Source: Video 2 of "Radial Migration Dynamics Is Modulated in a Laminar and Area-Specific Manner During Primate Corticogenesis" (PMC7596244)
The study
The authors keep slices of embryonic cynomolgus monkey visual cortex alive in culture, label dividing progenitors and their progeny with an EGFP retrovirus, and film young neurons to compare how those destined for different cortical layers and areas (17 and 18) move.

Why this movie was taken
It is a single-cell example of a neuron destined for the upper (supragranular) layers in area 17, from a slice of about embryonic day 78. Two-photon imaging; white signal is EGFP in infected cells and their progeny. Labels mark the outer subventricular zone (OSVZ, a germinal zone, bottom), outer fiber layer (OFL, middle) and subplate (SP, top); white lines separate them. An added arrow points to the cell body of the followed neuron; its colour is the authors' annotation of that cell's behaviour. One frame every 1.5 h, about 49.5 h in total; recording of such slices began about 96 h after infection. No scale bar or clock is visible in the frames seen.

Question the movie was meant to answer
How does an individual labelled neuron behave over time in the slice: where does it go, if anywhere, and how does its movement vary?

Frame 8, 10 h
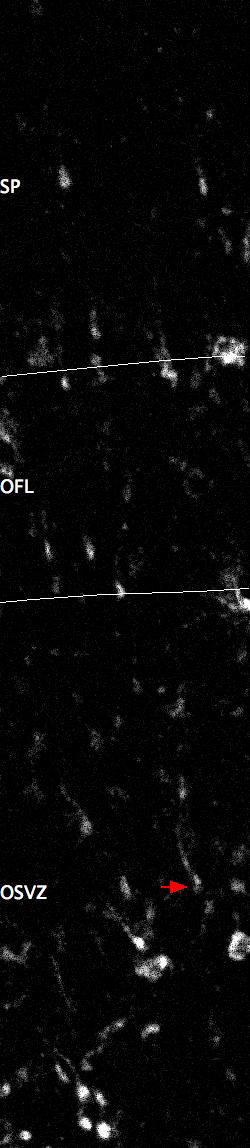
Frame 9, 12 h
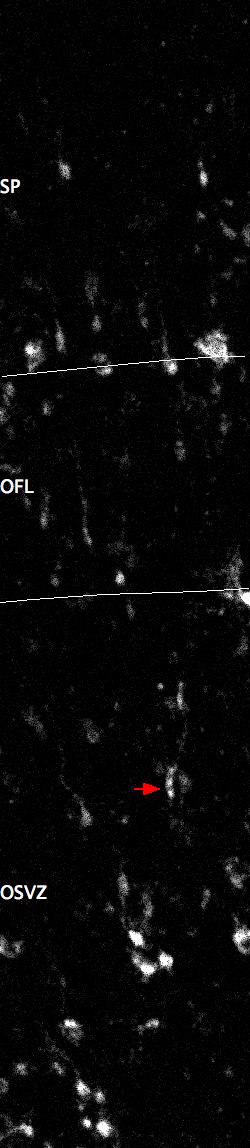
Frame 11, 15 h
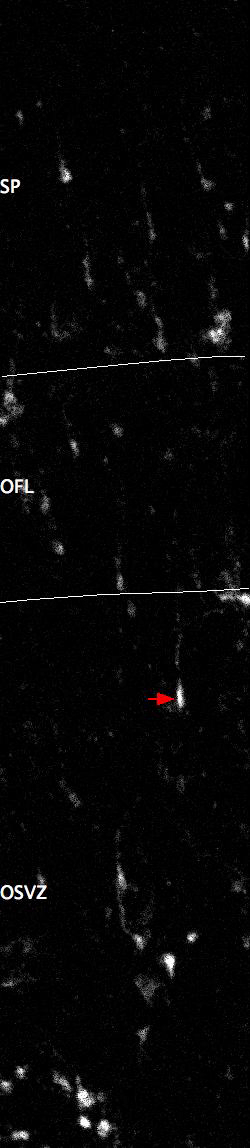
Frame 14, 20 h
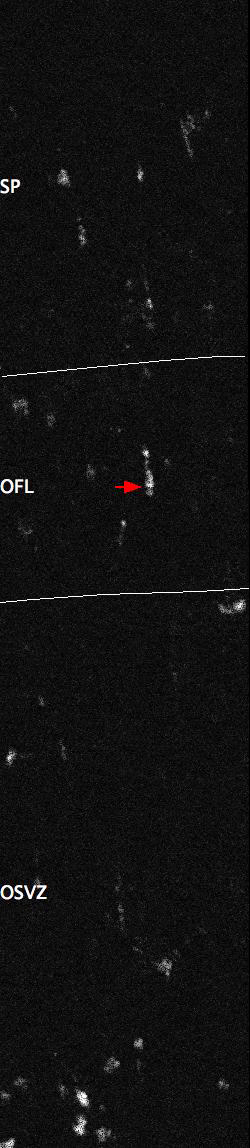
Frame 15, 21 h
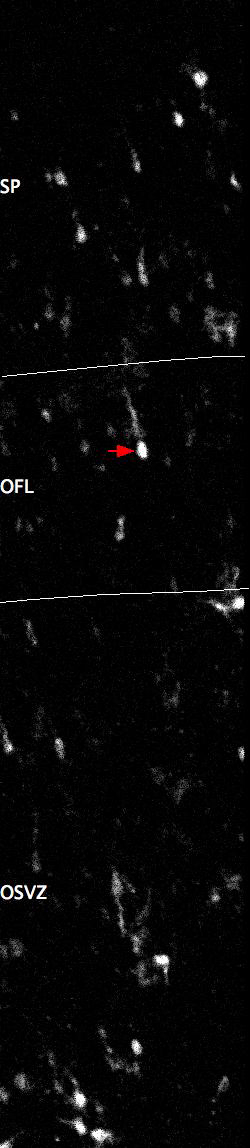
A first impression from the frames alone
Several neurons slow down just after entering the OFL, not at the border itself. Seen: the followed neuron crosses the border in its largest step (15–16.5 h), then gains only about one soma length before jumping again. The OFL neighbor enters at about 10 h, then barely moves just inside the OFL from 12 to 15 h before its next step. A third neuron crosses at about 32–34 h, makes two short steps until 38 h, then jumps more than three soma lengths. A fourth creeps only about two to three soma lengths in 15 h while straddling this place. The followed neuron also nearly halts right after entering the SP. Inference: once the soma is inside new tissue, the cell may need to re-anchor or change its guide or adhesion before pulling the nucleus again. The leading process enters first, so the trigger may be arrival of the soma or nucleus rather than first contact. The notes treated these slowings one cell at a time. Pauses are frequent everywhere, so four cells cannot exclude chance.

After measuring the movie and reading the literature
No clear slow zone just inside fiber layer
In one slice of monkey fetal cortex, some young neurons take short steps soon after entering a fiber layer, but they stop and start at every depth, and 8 of 20 crossings followed by a short step is what reshuffled steps also give.

Young neurons climbing from the outer germinal zone into the outer fiber layer (OFL) move in jumps. The first reader thought that four of them slowed just after entering the OFL and suggested re-anchoring in new tissue. Two needed tests cannot be run here: timing of the process tip against the cell body, and other slices. No adhesion, axon or glial marker is filmed, so the mechanism is untested.

Two of the four cells fit. The followed neuron crosses in its largest step (130 px), then makes one short step (16 px) and jumps again. The neighbour stalls 11-14 px inside, though it later stops longer, a third of the way in. The third neuron crosses fast and slows only 46-76 px inside; the fourth is slow on the line itself. The border is also uncertain: the two movies show the same slice, with the line drawn 19-40 px apart.

Irregular stepping produces such a pattern on its own, because long steps are the ones that cross lines and the next step tends to be closer to average. On the followed neuron, 930 arbitrary lines give a mean crossing step of 62 px and next step of 34 px. In Movie 1, 8 of 20 crossings of the real border are followed by a short step (40%), against 44% after shuffling each cell's steps. Somata are no more often still just inside the OFL than just below it. A strong artificial slow zone was detected; weaker ones were not tried.

Some results lean the other way. The two steps after the line are always on the slow side, ranking 0.09-0.29 for positions -30 to +40 px, with P=0.05 at -30 px. Somata are still more often at depth 0.2-0.4 of the OFL, though 3 of 47 sites give 45 of 149 events. At the next border, into the subplate, 15 of 19 crossings have a short next step against 61% expected (P=0.03, unadjusted), but this fades 20 px either way. The linker recovered only 20 of 32 reference steps.

The paper reports saltation, the followed neuron's 9 h subplate pause, and faster movement in the OFL than in the subplate (Fig. 2F). I found no border-aligned speed in its four figures, supplement or the passages read. Fiber-guided mouse neurons in culture also mix short and long steps.

Conclusion: the short steps are real, but their place just past this border is about what irregular stepping and choice of cells would give. This holds for one slice and about 20 crossings; a weak effect remains possible.

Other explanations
1. Re-anchoring or change of guide after the soma enters new tissue (first reader), about 8%. For: 2 of 4 named cells; the mild slow-side lean. Against: the other 2; 8 of 20 short next steps, no more than shuffled. Untested and impossible here: process-tip timing at 1.5 h, and any axon, glia, matrix or adhesion marker.

2. A slower zone about one third into the OFL, about 6%. For: still fraction 0.41 at depth 0.2-0.4 in both halves of Movie 1; lowest OFL mean step at depth 0.30-0.45, 10.4 px [6.8-16.2], and short steps 0.56-0.59 at 0.15-0.45. Against: 45 of 149 still events come from 3 of 47 sites, all at the left edge; step intervals overlap widely.

3. A halt just after SP entry, separate from the inner OFL, about 10%. For: followed neuron; 15 of 19 crossings (P=0.03); highest short-step share, 0.67, in the first fifth of the SP. Against: depends on exact line position, one of 12 lines tested, and the SP is slower on average anyway.

4. Drift, focus or noise artefact, under 3%: drift is small, and cells stall and jump in the same frames.

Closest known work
Nearest: PMC7596244 (source, opened). Same slice; saltatory movement, pauses, OFL velocity above SP; no border-aligned analysis. What is left as new is only a negative check: no clear excess of short steps past the OSVZ/OFL line in about 20 crossings.

PMC2440755 (passages opened): cultured fiber-guided cortical neurons move in saltatory steps, and 90% of cells mix short and long events. Same: irregular stepping needs no layer border. Differs: mouse culture, 2 min intervals.

PMC3904877 (passages opened): L1cam knockdown slows locomotion in the mouse intermediate zone. Adhesion affects speed; velocity averages only, no border alignment in those passages.

PMC4231986, PMC10957175, PMC11239934 (search abstracts only): rodent multipolar-to-bipolar change and matrix in intermediate zone/subplate. A related zone effect; the source paper reports that most of its monkey cells are bipolar.

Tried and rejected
Template matching of the two movies at scale 1 gave only weak matches, a first scale search likewise, and the next returned nothing; multi-scale correlation matched at 0.83 without rotation. The Movie 2 still fraction near the lines was not used, because drawn lines create false detections there (chance about 0.3). The 0.72 still fraction at depth 0.4-0.6 in Movie 2 was not read as a zone: it probably reflects one or few long-stopped cells such as the neighbour (inference). Automatic tracks were used only to compare depths. A check was a failed import. Process-tip alignment and other slices could not be tested.

